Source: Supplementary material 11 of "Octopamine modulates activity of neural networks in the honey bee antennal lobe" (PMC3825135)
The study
The authors image calcium in olfactory projection neurons of forager honey bees (Apis mellifera carnica). They record odour trials and background activity before octopamine, in 1 mM and 10 mM octopamine, and after wash.

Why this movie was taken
It appears to be one of the odour-trial movies, judging by its length and file order. Which odour (1-hexanol, 2-heptanone or 1-nonanol) and which of the four conditions is not certain. Projection neurons of the right antennal lobe were backfilled with the calcium dye Fura2-dextran. The coloured patches are probably glomeruli, outlined by computer from their activity; black is outside them. Colour is probably the false-coded 340/380 nm ratio change: towards red is higher calcium, dark blue lower. Odour trials were recorded at 5 Hz, with 30 frames before a 2 s odour pulse; 110 frames would be about 22 s if none were dropped. No clock or scale bar is visible in the frames supplied.

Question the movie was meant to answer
Does calcium in each glomerulus change during the recording, when, in which direction, and is it the same across glomeruli?

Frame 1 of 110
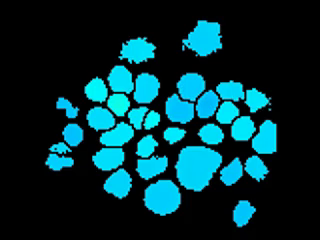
The bee's antennal lobe is its first olfactory centre, and each of the thirty or so patches here is probably one glomerulus. In honey bees, olfactory receptor neurons of generally one receptor type converge on a glomerulus and excite the dendrites of its projection neurons, while local interneurons, many of them inhibitory, link glomeruli. Projection neurons carry the resulting pattern to the mushroom bodies and lateral horn. Because Fura2 was backfilled into projection neurons, the ratio reports calcium in the lobe's output cells, which rises with their synaptic drive and spiking, rather than in the receptor input. An odour should therefore raise calcium in some glomeruli and leave others unchanged or inhibited. The study asks whether octopamine, which in bees is released by neurons linked to reward and arousal, alters that output; this movie's condition is uncertain.

The projection neurons now appear to be at rest, before the presumed odour pulse: calcium sits in a narrow, fairly low band in every glomerulus, with no strongly active one. A few neighbours on one side read slightly higher, and an adjacent trio across the lobe slightly lower. The display appears to be set to each glomerulus's own pre-odour average, so it shows change rather than resting level, and these differences are more likely spontaneous activity, which is common in these neurons, or noise; one frame cannot separate them.

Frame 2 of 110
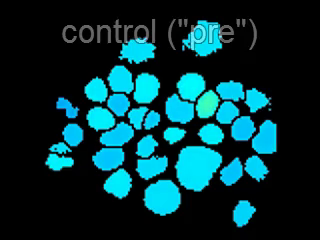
The projection neurons are still without a strong or shared calcium response, and the on-screen label now identifies this as the control ("pre") condition, so the activity precedes any octopamine treatment. One glomerulus in the previously low trio now reads highest in the lobe, while the one that read highest has fallen below most of its neighbours. Others shift slightly in either direction, and many barely move.

These reversals make fixed offsets between glomeruli a poor explanation for those differences, and their mixed directions argue against a uniform change in calcium or illumination. Separate glomeruli could be receiving brief, unsynchronised excitation from spontaneously firing receptor neurons, shaped by local inhibition. However, the steps are small and about 0.2 s apart, so measurement noise remains equally plausible; a real calcium transient should persist over several frames. An odour response is not expected this early in the baseline.

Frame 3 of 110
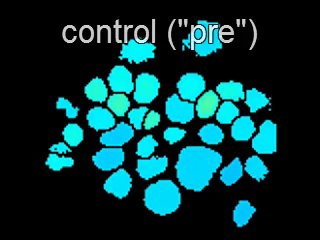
Projection neurons in several glomeruli now carry more calcium, with almost no matching falls, so the baseline is uneven but still lacks a strong response. The glomerulus that became highest in the last frame stays high, which favours a real, brief calcium rise there over single-frame noise, although two frames are thin evidence. On the other side of the lobe, two glomeruli in one cluster climb from among the lower readings to nearly its level, and a few at that edge rise less. Several near the high glomerulus rise a little too. The largest glomerulus slips only by about its usual flicker, and an elongated one beside the rising cluster stays low.

Spontaneous receptor-neuron firing could be exciting the projection neurons of these glomeruli. The rises lie on both sides of the lobe, so no single shared input or one-sided movement explains them easily, though a small common shift in the ratio could add to them. The two new rises need to persist before they count as transients. If the odour timing is right, none of this is odour-driven.

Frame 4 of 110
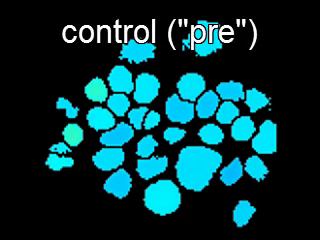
The projection neurons remain at baseline, and the small rises noted earlier have not lasted. The two glomeruli that had just climbed in the cluster drop back to the level of their neighbours in one frame, about 0.2 s. The glomerulus across the lobe that stayed high for two frames is back at its own ordinary level. Calcium bound to the dye and cell buffers usually clears more slowly than this, so these steps look more like measurement noise, and my earlier lean toward a real transient in that glomerulus is weakened.

Two glomeruli at the lobe's edge instead hold slightly raised calcium and edge upward, making them the better candidates for spontaneous receptor-driven excitation, though the change is still small. The elongated glomerulus stays a little low, perhaps from weak drive or inhibition. Falls now occur on both sides, while the largest glomerulus barely moves.

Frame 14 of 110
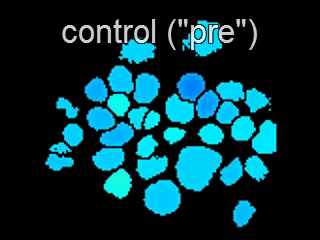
The projection neurons are still in their spontaneous baseline, with no lobe-wide response, and most changes remain short. Of the two raised edge glomeruli, the upper one peaks at about 0.8 s and is below its average by 1.2 s, while the lower one peaks at about 1 s, falls back within 0.4 s and then flickers. The glomerulus across the lobe that had been high early on rises again, is raised for about 0.4 s and stays just above its average for about a second more before dropping low. A quick rise and slower fall fits a short burst of spikes, probably driven by spontaneous receptor firing, followed by calcium clearance.

At about 1.8 s a glomerulus beside that one becomes the highest so far, with two touching neighbours and the elongated glomerulus across the lobe raised in the same frame; all are down in the next, so a shared artefact or noise is as likely as a synchronous burst. Another in the main cluster swings up and down between single frames, faster than calcium usually clears. The newly lowest glomerulus has been low for only two frames and may not be inhibited. The largest changes little. At about 2.6 s, none of this should be odour-driven.

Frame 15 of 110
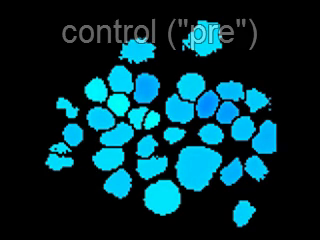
The projection neurons remain at baseline, with small, mixed calcium changes and no shared response. The glomerulus that had abruptly become lowest returns to its neighbours' level within about 0.2 s, so the last note's doubt about inhibition there was justified: noise explains that dip better than a sustained loss of drive. A glomerulus on the opposite side jumps from among the lowest to among the highest, while a nearby one falls. The first could be the onset of a spontaneous burst, but only persistence would show it.

The glomerulus touching that riser keeps relatively high calcium, and one beside the recovered glomerulus stays low, making these slightly better candidates for real differences in excitation or inhibition. Several glomeruli on the latter side decline together, including one at the lobe's edge, so weak shared inhibition, movement or uneven noise are all possible. The large glomerulus barely changes, perhaps because its signal averages more pixels.

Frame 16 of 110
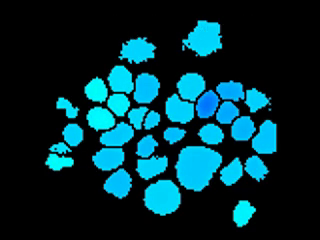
The projection neurons are still at baseline about 3 s in, but two local differences have now lasted from one frame to the next. In one cluster, two touching glomeruli keep raised calcium and a third beside them climbs from mid-range to join them. Spontaneous receptor firing, perhaps with common receptor input, could be driving their projection neurons, though scattered light from neighbours could also link them. The third rise is only one frame old.

Across the lobe, the lowest glomerulus dips slightly further, its fourth low frame in a row, and two next to it remain fairly low. That favours a real loss of drive or local inhibition over single-frame noise.

Other changes look less physiological: a small glomerulus near the raised group loses its high reading within about 0.2 s, while a low one beside that group partly recovers. Two separate peripheral glomeruli rise together, but need to persist. The largest glomerulus is nearly unchanged, so there is no lobe-wide drive.

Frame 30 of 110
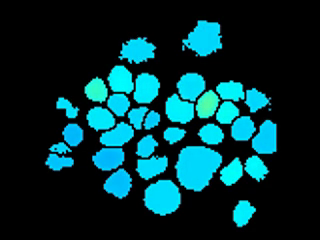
The projection neurons now show clearer spontaneous activity: separate glomeruli raise or lower their calcium for about a second or longer. At about 3.2 s two touching pairs on opposite sides of the lobe rise in one frame; only one member, beside the formerly raised trio, stays high, until about 4.4 s. As it fades, the round glomerulus of that cluster is raised for about 0.6 s, with a weaker, flickering rise in the elongated one touching it. Across the lobe, the lowest glomerulus and two neighbours stay low for roughly 1.4 s before recovering, and then two pairs on that side climb. One peripheral pair peaks near 5.4 s, the largest swing of the baseline, and declines over the next 0.4 s.

These durations and staggered timings fit bursts and lulls of projection-neuron spiking, probably from spontaneous receptor firing shaped by local inhibition, better than pure frame noise. Near 5.4 s several glomeruli in that half rise together, so shared input, movement or scattered light may contribute; the largest is nearly flat.

The previously lowest glomerulus becomes the highest and holds that level for the last two frames, which suggests a real burst. The raised trio broke up. If the timing is right, this is the last baseline frame, so none of this is odour-driven.

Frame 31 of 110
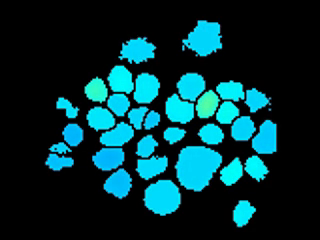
The projection neurons are not newly sampled here: every glomerulus keeps its previous level, although in each earlier step noise and spontaneous activity changed many of them. The same repeat sits at the same point in other odour trials from this set, so this is almost certainly the last baseline image shown twice, at about the moment the odour should begin.

The frame therefore says nothing about whether the projection neurons had begun to respond, and it does not extend the raised calcium in the highest glomerulus beyond the two frames already seen. A delay before any response would be expected in any case, because the odour must first reach the antenna and activate receptor neurons, and projection-neuron calcium then needs time to build up. Frame-based times from here on, including odour onset, could be off by about 0.2 s.

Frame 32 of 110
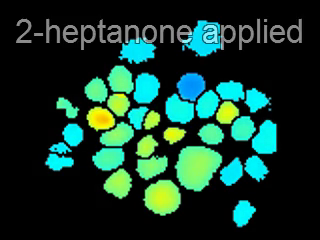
The projection neurons now respond to odour: the label announces 2-heptanone, which settles the odour's identity, and calcium jumps in more than half of the glomeruli in one frame step. The strongest rises are about twice the largest baseline swing, and they are shared by glomeruli that had fluctuated separately, as expected when receptor neurons of several types are excited together. 2-Heptanone is a compound that workers secrete from their mandibular glands (PMC3472974).

The pattern is graded. One glomerulus leads, with a neighbour, two small interior ones, a large round one and one across the lobe also strong; the largest, which barely changed before, rises clearly. Several peripheral glomeruli stay at baseline, so a uniform artefact is unlikely. One glomerulus falls well below its neighbours, probably through inhibition by local interneurons, if the drop lasts.

The glomerulus that was highest at the end of baseline returns close to its ordinary level, so its rise was brief. The previous image was a repeat, so the true time between the two measurements is uncertain.

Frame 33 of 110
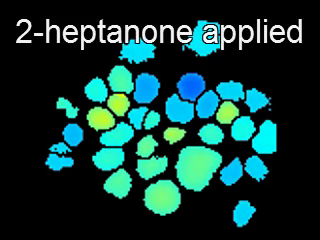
The projection neurons' response to 2-heptanone is already falling from its first level, although by nominal timing the 2 s pulse should still be on. Calcium drops in nearly every glomerulus within one frame step, yet the odour pattern largely survives: the leader, its neighbour, the small central glomerulus and the one across the lobe remain high, and the largest stays moderately raised.

The falls are unequal. The leader loses much of its peak while its neighbour barely changes, so the two now read alike; a small one nearby returns almost to the weak responders. The glomerulus that fell at onset sinks further, and several weak responders decline too, which strengthens the case for inhibition there.

Local interneurons recruited by the odour could be spreading inhibition across the lobe, with receptor adaptation perhaps adding to it. However, so fast and shared a drop could also include tissue movement or a ratio shift, so it needs to persist.

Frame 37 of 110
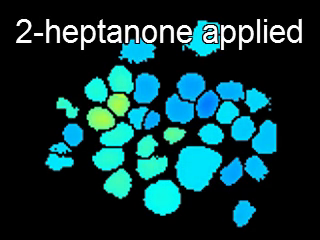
The projection neurons' response to 2-heptanone is becoming more selective while, by nominal timing, the odour is still on. Over about 0.8 s the original leader and its neighbour stay highest, the leader even recovering briefly, and one touching their group has a second rise lasting about 0.4 s. The largest glomerulus and the large round one instead decline step by step, and the one across the lobe fluctuates before losing its strong response. The smallest interior glomerulus, among the strongest at onset, drops fastest and is already below its pre-odour level, whereas the small central one fades more slowly.

This persistence makes the last note's fall more likely to be physiological. Sustained receptor input probably maintains the leading pair, while receptor adaptation and interneuron inhibition shorten activity elsewhere. In other recordings from bee projection neurons, brief excitation followed by inhibition is a known response type (PMC11377060).

The glomerulus I took as inhibited rebounds for one frame and then slips below baseline again, so inhibition there stays possible; an adjoining one, now low for four frames, is a better candidate.

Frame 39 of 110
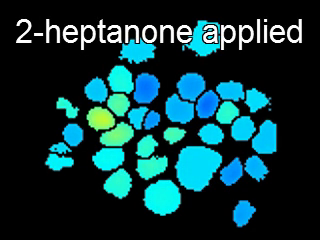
The projection neurons' response to 2-heptanone is being reshaped rather than simply fading, although the nominal 2 s pulse should still be on. The leading pair separates: one member climbs and then stays the highest in the lobe, while its partner declines over two frame steps. A moderate responder touching the stronger one rises steadily over about 0.4 s and overtakes that partner. Two glomeruli bordering this group lose calcium stepwise, one falling to near the lowest level, and the largest glomerulus holds.

Opposite changes in adjoining glomeruli argue against uniform adaptation, scattered light or a shared ratio shift. Continued receptor drive probably sustains some projection neurons while local inhibition and differing adaptation reduce others. My suggestion that sustained input maintains both leaders now fits only one.

Across the lobe, one glomerulus jumps in a single step, so it may be a late burst or noise. The adjoining inhibition candidate remains low.

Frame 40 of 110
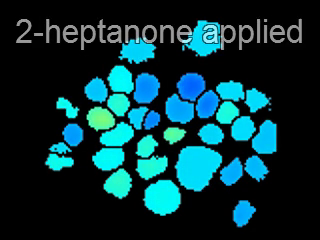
The projection neurons' strongest responses to 2-heptanone are weakening as the pulse should be ending: about 2 s have passed since nominal onset, and the odour label is fading. The highest glomerulus loses calcium in one step but remains among the top two, its partner declines further, and the touching responder that had just climbed drops to the level of ordinary responders. The small central glomerulus instead rises to match the leader, so this is not a uniform loss of signal.

Receptor adaptation, or the first loss of odour drive, could be lowering activity in the leading group, with interneuron inhibition making the decline uneven. However, the responder's fall undoes its 0.4 s climb in one step, quicker than calcium usually clears, so I gave that climb too much weight as reshaping.

Across the lobe, the late jumper nearly holds, which slightly favours a real burst. The low glomerulus I proposed as inhibited stays low, and a neighbour falls to about its level or below, consistent with local inhibition if it lasts.

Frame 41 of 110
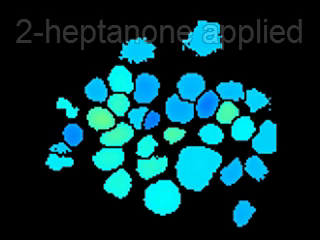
The projection neurons still carry a clear 2-heptanone response at about the time the pulse should end, so odour-evoked calcium has not yet cleared. That is expected, because receptor firing can briefly outlast the odour, and dye-bound calcium falls slowly. The leader and the small central glomerulus each decline slightly but stay near the top of the lobe.

The responder touching the leader recovers much of its last loss, so that one-frame drop was probably mostly noise, and I discounted its earlier climb too heavily. Across the lobe, the late jumper rises again and one or two neighbours edge up. Persistence over three frames favours a real delayed burst, perhaps from late excitation or release from inhibition, though shared movement could contribute.

The neighbour that had dropped to the lowest level rebounds at once, weakening the case for inhibition there. The original candidate remains low, and the largest glomerulus barely changes.

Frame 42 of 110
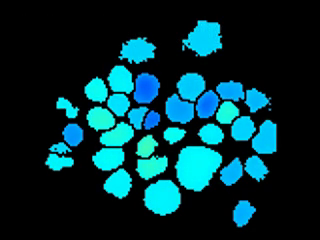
The projection neurons' strongest responses now decline together as the odour label disappears, consistent with receptor drive being withdrawn after 2-heptanone ends. The leader and its partner, a touching responder, the small central glomerulus and the late jumper across the lobe all lose calcium. The leader has fallen in each of the last four frame steps, which makes real decay likely there. It stays above many neighbours, as expected if residual firing and slow clearance of dye-bound calcium outlast the pulse.

The loss is not uniform. One at the margin of the leading cluster climbs from a low to an intermediate level, and another in the lobe's interior becomes the highest. Release from interneuron inhibition could produce such rises at odour offset, but each is one step old and could be noise.

Two glomeruli beside the cluster are now the lowest. One dropped in this step and might not stay there. The other, the smallest interior one, was among the strongest responders at onset and has slid steadily below its pre-odour level for over a second, beyond what calcium clearance alone can explain, so inhibition or hyperpolarisation after firing is likely.

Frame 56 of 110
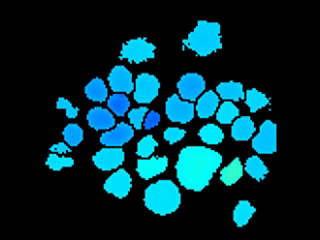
The 2-heptanone response has now largely ended, and several projection neurons pass into a quiet phase below their own pre-odour level. The smallest interior glomerulus, a strong responder at onset, shows this most: it is the lowest in the lobe throughout, depressed by about half the size of its onset rise. The leader's partner is low early, and the rest of the leading cluster, still raised about 0.4 s into this interval, drops within the next 0.6 s and stays mostly low. Loss of receptor drive explains the return to baseline; the further fall suggests lingering interneuron inhibition or hyperpolarisation after strong firing, though local movement or drift could add to it.

Just after the label vanishes, three scattered glomeruli that had been low late in the odour step up together, and one stays up for about 0.8 s. Release from inhibition at odour offset is a likely cause. The main inhibition candidate instead sinks further, is lowest near 9.4 s and partly recovers only after about 10.2 s, so its low spell outlasts the odour.

Two touching interior glomeruli stay slightly above baseline, one of them for the whole interval, so their late response was not noise. A peripheral glomerulus jumps to the highest level in the last frame only.

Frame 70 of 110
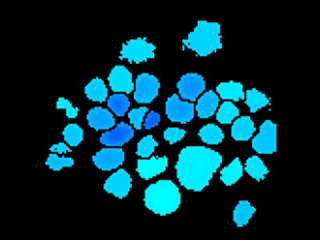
The projection neurons are back to mostly unsynchronised spontaneous activity, about 3 to 6 s after 2-heptanone ended, but part of the formerly leading cluster and its smallest interior neighbour stay below their pre-odour level. The peripheral glomerulus that was highest falls over about 1 s, with a second small peak on the way, which supports a brief burst there. Near 12 s one glomerulus beside the quiet cluster peaks strongly and one at the same edge of the lobe rises with it. The peak is gone within about 0.4 s; many neighbours rise slightly at the same moment, so movement or a shared artefact may contribute.

Across the lobe, several neighbouring glomeruli, including the former inhibition candidate, return to about their pre-odour level from about 12 to 12.8 s, then slip below it. Common receptor input or weakened local inhibition could link them.

The round and elongated glomeruli and the leader's partner remain mostly low, and the smallest interior one is still well down though less so than before. Such a long depression in strong responders suits slow inhibition or post-spike hyperpolarisation better than fast inhibition, although baseline drift is possible. The largest glomerulus changes little.

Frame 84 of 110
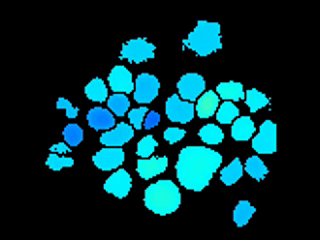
The projection neurons remain in uneven spontaneous activity, about 6 to 9 s after 2-heptanone ended, without the odour pattern returning. At the edge of the formerly leading cluster, one glomerulus climbs from a low level to just above its average by about 14.2 s, holds it unevenly for about 1 s and sinks again, consistent with a weak, probably receptor-driven burst. Two touching glomeruli across the lobe climb from low levels, are up together near 15.5 s and drop by 16.2 s; one then becomes the highest in the lobe. Shared input could link them, but many neighbours rise with that last step, so movement may contribute. The large round glomerulus, normally one of the steadiest, is modestly raised from about 15.4 s and highest near 16 s.

The quiet cluster is not uniformly depressed: the elongated glomerulus recovers to near its average by the end, while the round one rises, sinks again and only partly recovers. Fading slow inhibition could explain the first, but renewed dips this late suggest spontaneous loss of drive, weakening a single, lasting odour after-effect there. The smallest interior glomerulus stays well below its pre-odour level except for one brief return, so its depression has now lasted more than 8 s.

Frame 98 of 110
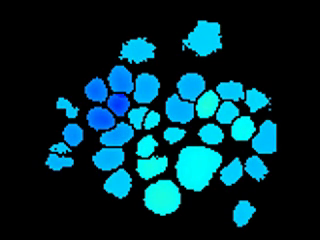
The projection neurons stay in spontaneous activity, about 9 to 11 s after 2-heptanone ended, while much of the formerly leading cluster sinks to a new low. Four adjoining glomeruli there lose calcium: one drops early and stays mostly low, and another falls unevenly for over 2 s. The elongated one holds a brief rise, then declines too. So late a fall suggests shared loss of receptor drive or local inhibition rather than an odour after-effect, though bleaching or drift could contribute. One member rises sharply for an instant, then becomes the lowest, which may be a short burst or noise.

Across the lobe, one glomerulus stays raised for the last second, and the former inhibition candidate peaks with it near 19.2 s. The largest and a touching neighbour peak together twice, near 17.8 s and again near 19 s, each time for 0.4 s or less. The second peak falls just as the cluster is lowest, so scattered light between the two or slight movement is possible.

The smallest interior glomerulus finally returns to its pre-odour level, overshoots near 17.6 s, falls back by 18.8 s and recovers again. Its long depression is therefore reversible, as expected of fading inhibition or hyperpolarisation with receptor drive returning.

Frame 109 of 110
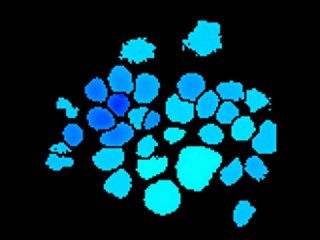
The projection neurons end the recording in spontaneous activity, about 11 to 13.5 s after 2-heptanone, with no return of the odour pattern. The strongest event comes first: the large round glomerulus, normally one of the steadiest, peaks at about 19.6 s and is back within one frame step. Its neighbours do not follow, so movement is a poor explanation; a very short burst or a one-frame artefact is possible.

In the formerly leading cluster, the round glomerulus and a touching one partly recover by about 20.4 s, stay higher for roughly 1 s, then sink back to the lowest levels. That reversal makes bleaching or steady drift, which I suggested last time, a poor main explanation; waxing and waning receptor drive or local inhibition fits better. The elongated one stays low. A peripheral glomerulus beside the cluster is raised near 20.2 to 20.4 s and falls by 20.6 s.

Across the lobe, one glomerulus peaks near 20.8 to 21 s and several neighbours are raised with it or soon after, possibly through shared input, though movement could also link them. The smallest interior glomerulus falls again and stays low. The largest and two neighbours, all odour responders, remain slightly above their pre-odour level, perhaps from tonic drive, slow clearance or drift.

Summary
In the honey bee antennal lobe, receptor neurons excite projection neurons glomerulus by glomerulus, and local interneurons shape the output. Fura2 calcium here reports that output, displayed relative to each glomerulus's own pre-odour average. In the control condition, from 0 to 6 s, glomeruli showed small, mostly unsynchronised changes. Some lasted about a second, like spontaneous bursts; many one-frame steps were probably noise. At about 6.2 s, as 2-heptanone was announced, calcium rose together in more than half of the glomeruli, strongly in a few and little in several peripheral ones. It fell partly within one frame step, then continued unevenly for about 2 s, probably through receptor adaptation and inhibition. After about 8.2 s most responses faded, although two interior glomeruli stayed slightly raised for over 2 s. The smallest interior glomerulus, strong at onset, fell below its pre-odour level within about 1 s and stayed there until about 16.8 s. Part of the strongest cluster dropped below baseline by about 9.2 s, then waxed and waned, ending lowest at 21.6 s, while other glomeruli resumed spontaneous activity. Times are nominal; frame 31 is a repeat.

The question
The movie answers this largely for one trial. Calcium changes, the main change is an increase at odour onset (frame 32), and it differs among glomeruli. Frame 33 shows strong, moderate and near-baseline glomeruli side by side; frame 42 shows a weaker, uneven response; frame 109 shows the odour pattern gone and its strongest responders among the lowest. Decreases also occur. One glomerulus fell at onset (frames 32 and 33) and rebounded briefly. One beside it stayed below baseline from frame 33 until about frame 51, but it had dipped for over a second before the odour too, so odour-driven inhibition there is likely rather than proven. Exact latency is uncertain, and a single control trial cannot show repeatability or any octopamine effect.

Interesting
First, strong excitation gave way to long depression. The smallest interior glomerulus rose sharply at onset, then stayed about half that amount below baseline for roughly 3 s after the odour and recovered only after about 8 s; the two strongest responders in frame 33 also sank and end among the lowest in frame 109. In the same lobe's control trial with 1-nonanol, which barely excited this small glomerulus, neither it nor the leading pair dipped in the first 3 s after the odour, so simple drift in every trial is unlikely. Excitation followed by inhibition is known in bee projection neurons (PMC11377060). Confidence in an after-effect is moderate for the small glomerulus, low for the leading pair's late swings. Repeated and odour-free trials, intracellular recording and GABA-receptor blockers would test it.

Second, at odour offset some glomeruli stepped up from low levels together (about 8.4 s), while two touching interior ones stayed slightly raised for over 2 s. Release from inhibition could explain the first; prolonged receptor firing or slow calcium clearance could explain the second. Confidence is moderate that the activity is real, low about the cause. Varied pulse lengths and receptor-neuron imaging would help.

Third, touching glomeruli rose and fell together without odour: their correlation was about 0.45 before the odour and again late, and near zero beyond about three glomerular widths. Shared interneuron input could do this, but inhibitory links in this lobe are patchy and need not follow proximity (PMC10299490), so scattered light or local movement is at least as likely. Confidence is high in the pattern, low in its cause. Paired recordings would test this.

